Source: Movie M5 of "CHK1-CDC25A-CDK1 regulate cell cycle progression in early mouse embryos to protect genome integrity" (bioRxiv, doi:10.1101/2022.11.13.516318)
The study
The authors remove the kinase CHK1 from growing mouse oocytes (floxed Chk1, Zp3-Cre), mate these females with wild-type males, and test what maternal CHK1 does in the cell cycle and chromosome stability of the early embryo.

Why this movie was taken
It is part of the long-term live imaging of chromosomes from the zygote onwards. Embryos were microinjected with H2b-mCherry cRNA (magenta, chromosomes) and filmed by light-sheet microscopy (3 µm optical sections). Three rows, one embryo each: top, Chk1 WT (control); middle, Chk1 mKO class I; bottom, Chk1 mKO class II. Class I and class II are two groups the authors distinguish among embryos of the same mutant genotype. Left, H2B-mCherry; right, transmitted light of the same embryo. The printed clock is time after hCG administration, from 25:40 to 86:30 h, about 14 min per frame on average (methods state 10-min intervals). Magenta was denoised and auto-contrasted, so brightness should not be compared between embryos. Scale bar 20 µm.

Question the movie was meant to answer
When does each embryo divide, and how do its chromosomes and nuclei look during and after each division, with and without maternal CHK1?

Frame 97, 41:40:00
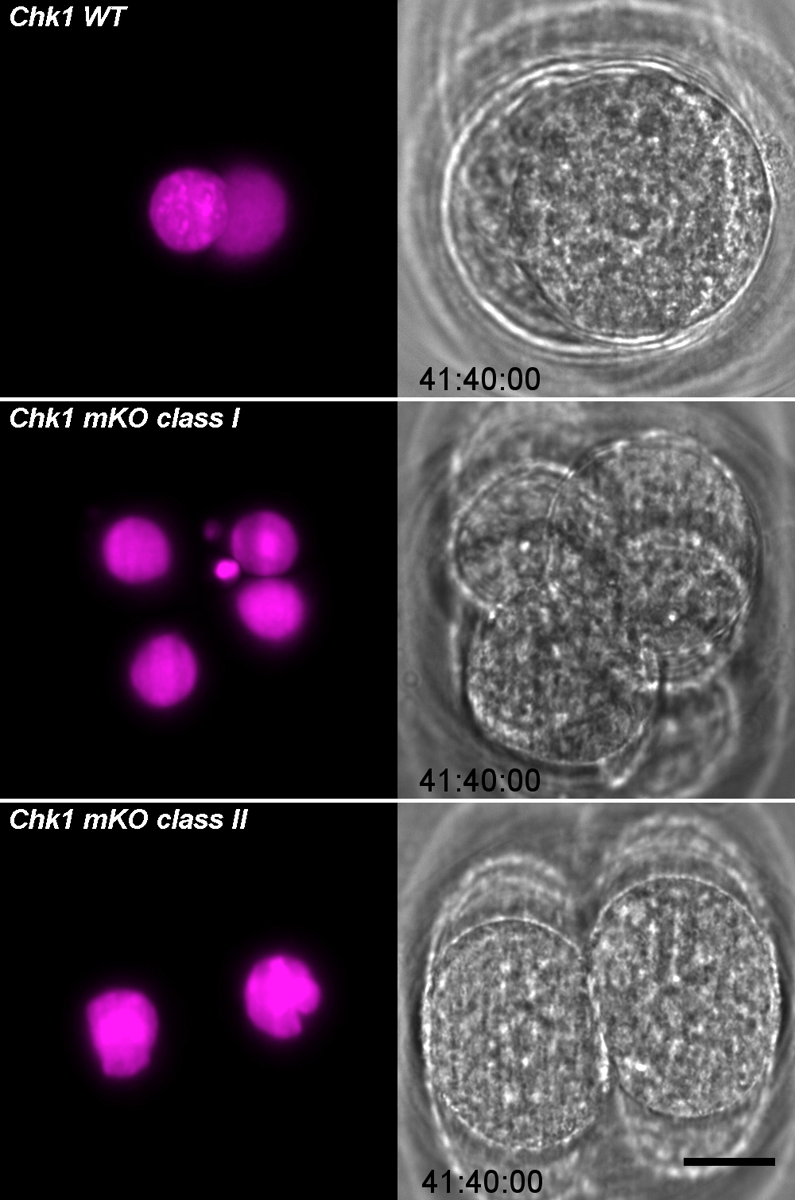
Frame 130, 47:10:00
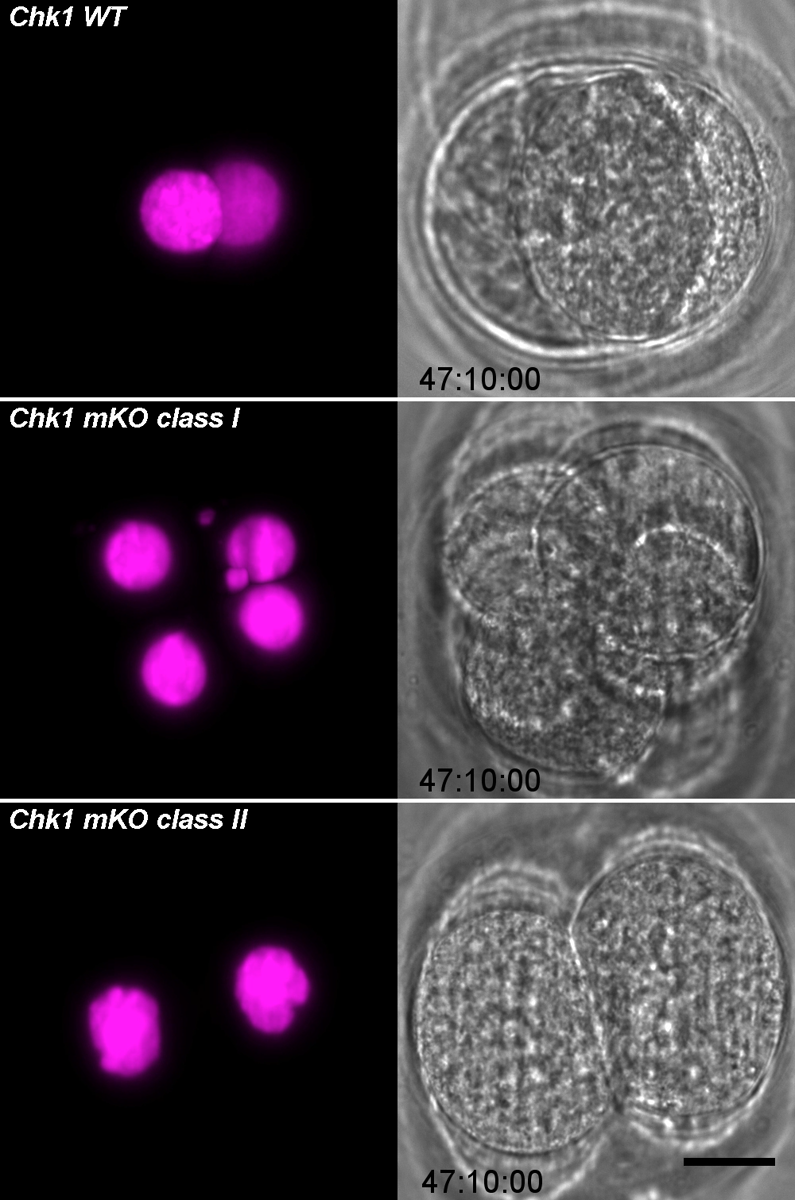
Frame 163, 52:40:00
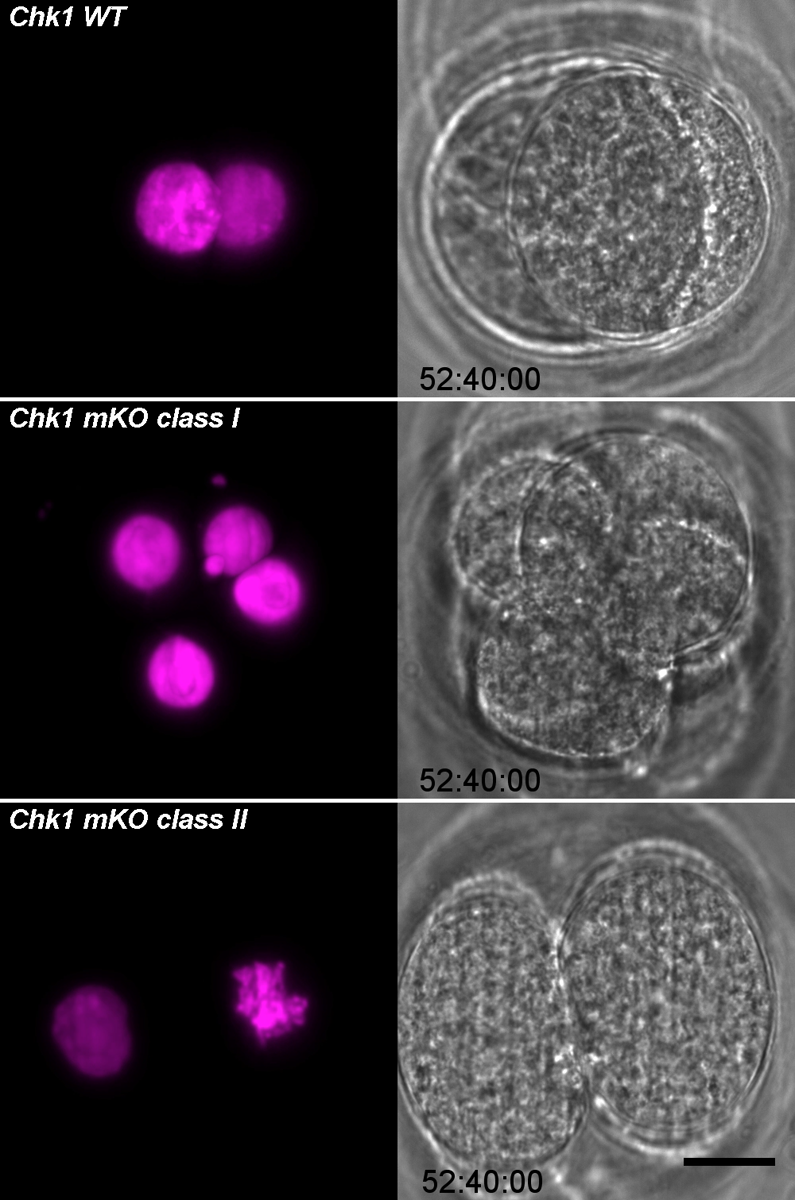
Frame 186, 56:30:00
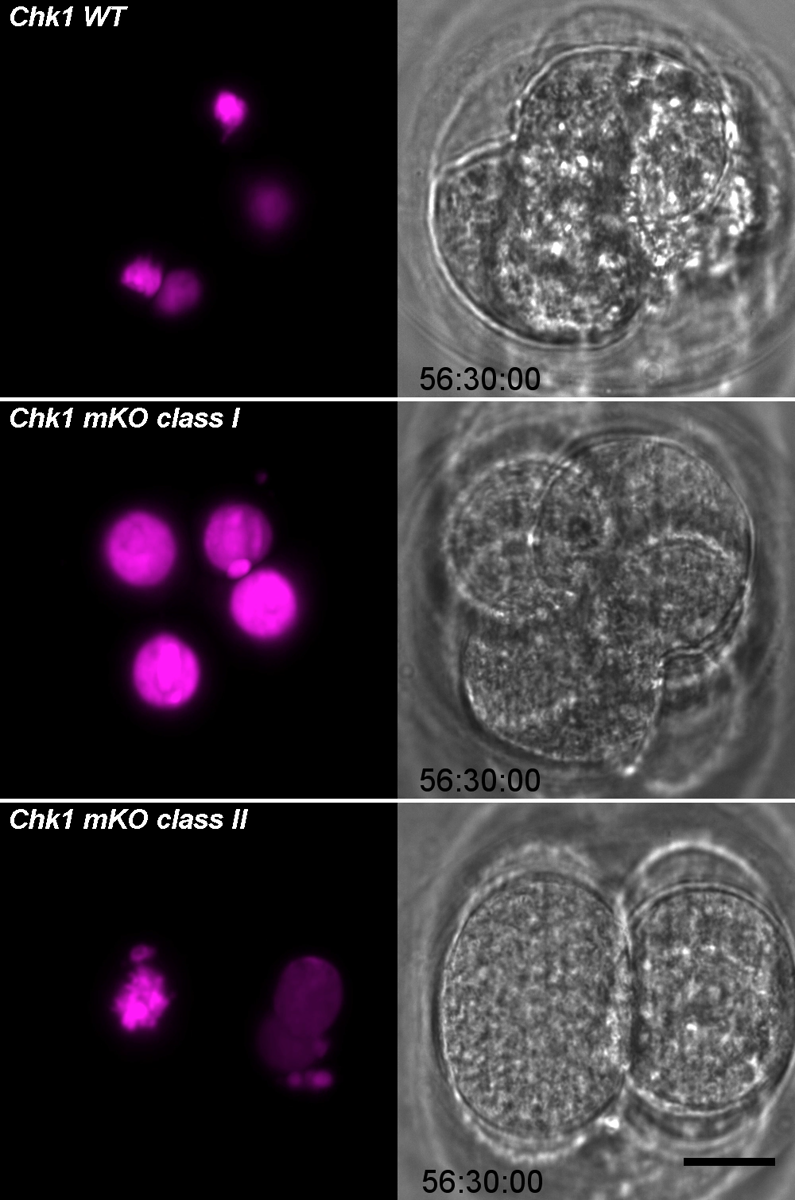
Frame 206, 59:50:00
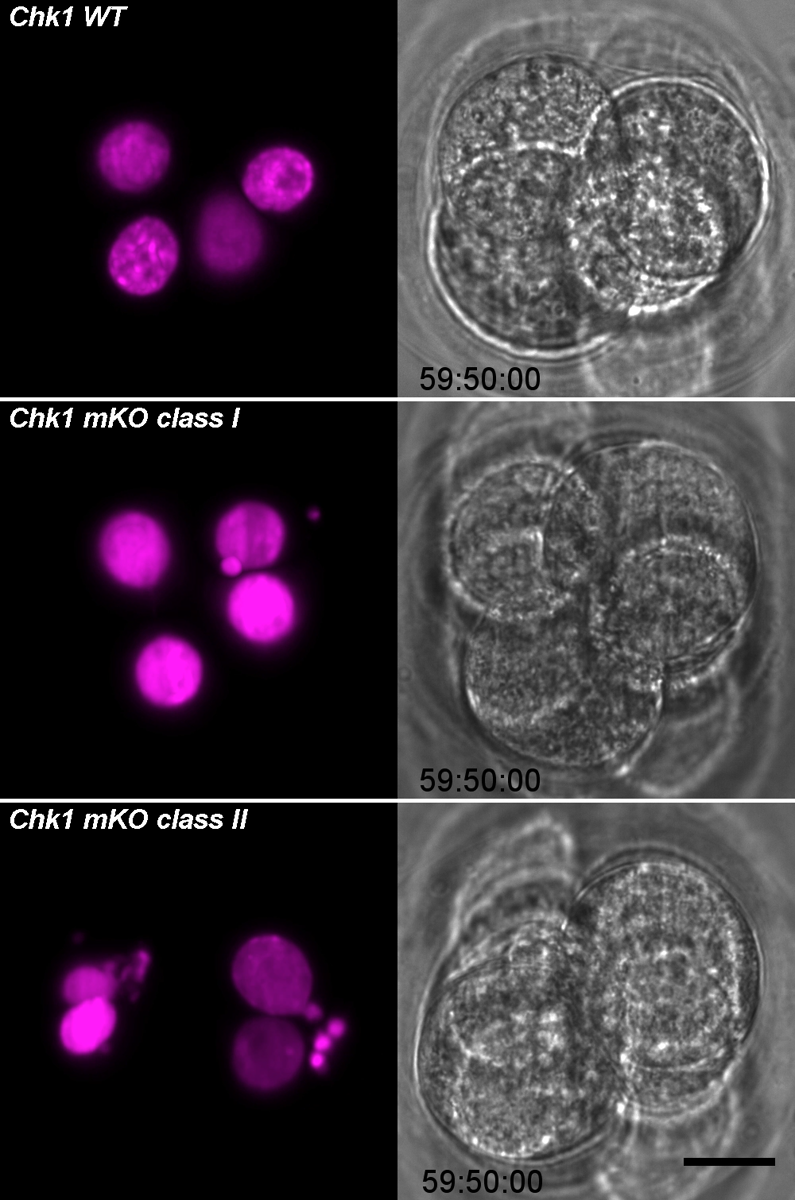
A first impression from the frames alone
A chromatin link may persist from one faulty division into the next. Seen: from the second mitosis one nucleus keeps a point toward its sister. A thread rises from that point at 49:00-52:20. An outlying piece lies at the same spot when the chromosomes condense (65:10), and that mitosis then bridges (66:30-67:30). By the notes, the undivided sister draws a tail toward one of these daughters at 81:30. Established: bridges from under-replicated or fused chromosomes can persist for hours in other cells. Inference: an unresolved link surviving about 26 h of interphase could carry the defect forward as a breakage-fusion-bridge-like cycle. The 81:30 tail may instead be cytoskeletal.

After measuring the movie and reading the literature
DNA-like thread lingers between sister embryo nuclei
After a faulty division in a mouse embryo lacking maternal CHK1, a thin histone-labelled thread stayed on one nucleus pointing at its sister for about 14 hours and marks returned at the same spot until that nucleus divided badly again, but an unbroken link and a causal role are not shown.

What cannot be tested here comes first: no membrane marker, and sections too coarse to say whether a link is continuous or causes anything.

Both second anaphases of the class I embryo stretch into thick bridges, as the paper shows. In the left pair the lower nucleus keeps a sister-facing point in every measured frame for about 14 h, and between about 49:00 and 52:40 it carries a thread that swings smoothly for over twenty frames. This is well above noise and above most wild-type nuclei.

From about 52:40 the evidence thins. The lower nucleus rounds to wild-type shape. The upper one seems to point at the same place later, but the bump is wild-type-sized and only its direction is unusual. Dots lie at the contact site in 29 of 73 frames, against 3 of 73 further out, yet a wild-type pair also scores in at least 7 of 43, and there are empty stretches. At 65:00, as the lower nucleus condenses, a bright bead on a stalk appears within 8-23 pixels of the earlier marks. The best reading is that some bridge chromatin was still there; an unbroken link for 27 h is possible, not shown.

That such threads are DNA gains independent support: a fixed class I embryo in Fig. S2E, at 50 h, has two teardrop nuclei joined by a DAPI thread. The authors mark it as DNA damage and do not follow it. The effect is not confined to one embryo: in M6, the nucleus of a bridged pair stays pointed with a faint tail 12-21 h after division, and the second pair of M5 shows a thread at about 30 h. Two other M6 rows show none. M3 has tailed nuclei for 33 h, but under CDK1 inhibition.

Only one tethered nucleus was followed into a further mitosis, and it bridged: one of one. That cannot establish inheritance of the defect. The anaphase is unsegregated along nearly its whole length, and another class I embryo fails its third mitosis without such a thread, so ongoing damage from CHK1 loss suffices. The 81:30 tail is real but appears in one frame, after the embryo shifted.

In cultured cells, bridges that outlast interphase and spoil the next division are established, above all when cells cannot pull apart. What is left as new is the live time course in cleavage embryos. A DNA and membrane co-label through the next mitosis would settle it.

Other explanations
(a) The bridge broke around 52:40 and stubs or debris remain: 45%. For: D rounds up and the signal becomes intermittent. Against: bead on a stalk near the old site at 65:00; U's fixed direction at 195-217.
(b) A cytoplasmic or microtubule bridge pulls the nuclei: 15% as sole cause. For: both nuclei point at the contact. Against: DAPI thread in Fig. S2E; no such thread in the one WT 4-cell embryo. May coexist with chromatin.
(c) Frame 237 bead is a micronucleus or a different piece: 30%. For: nothing detected at the site at 234-236, fragments are common. Against: stalk, near-identical site.
(d) Third mitosis fails from CHK1 loss itself: 80%. For: anaphase 241 is unsegregated along nearly all its length; another class I embryo (M2) has a scattered third mitosis with no such thread.
(e) The 81:30 tail is mechanical, from the embryo shifting: 50%.
(f) Display artefact: below 5% for frames 141-163; cannot be excluded for single dots (WT control).

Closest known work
Nearest opened: PMC7347108 (Umbreit 2020, passages): in cultured cells bridges last about 10 h, rarely break before the next mitosis when cells cannot move apart, and 52% (broken) or 65% (unbroken) of next divisions give micronuclei. Same: long-lived bridge and a faulty next division. Differs: cell lines, induced bridges, sequencing.
PMC8494802 (passages): Cas9-cut mouse embryos, bridges and micronuclei tracked over three divisions with copy number; no long interphase thread in the passages read.
PMC8505897 (passages): bridges may break in mitosis or persist to interphase.
Abstracts only: PMC2851613, PMC6972754, PMC10875028 and PMC13396663.
Left as new: the live time course in cleavage embryos (point for about 14 h, marks to about 27 h, one pair).

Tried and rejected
Dots as proof of continuity: rejected, because a WT pair gives the same detector hits in at least 7 of 43 frames. Handover from D to U as a firm claim: withdrawn, U's point is WT-sized. Claim that the paper never shows a bridge in interphase: withdrawn after Fig. S2E. The non-sister U-R control is contaminated by nearby nuclei in its outer bins; its central bins give 2-3 of 87. Watershed lost the right-hand pair; first WT control crashed, redone. M6 early blocks have lower R (0.64-0.74). Intensity not quantified (saturated, auto-contrasted). No midbody resolved in transmitted light. M1 and M4 not opened.

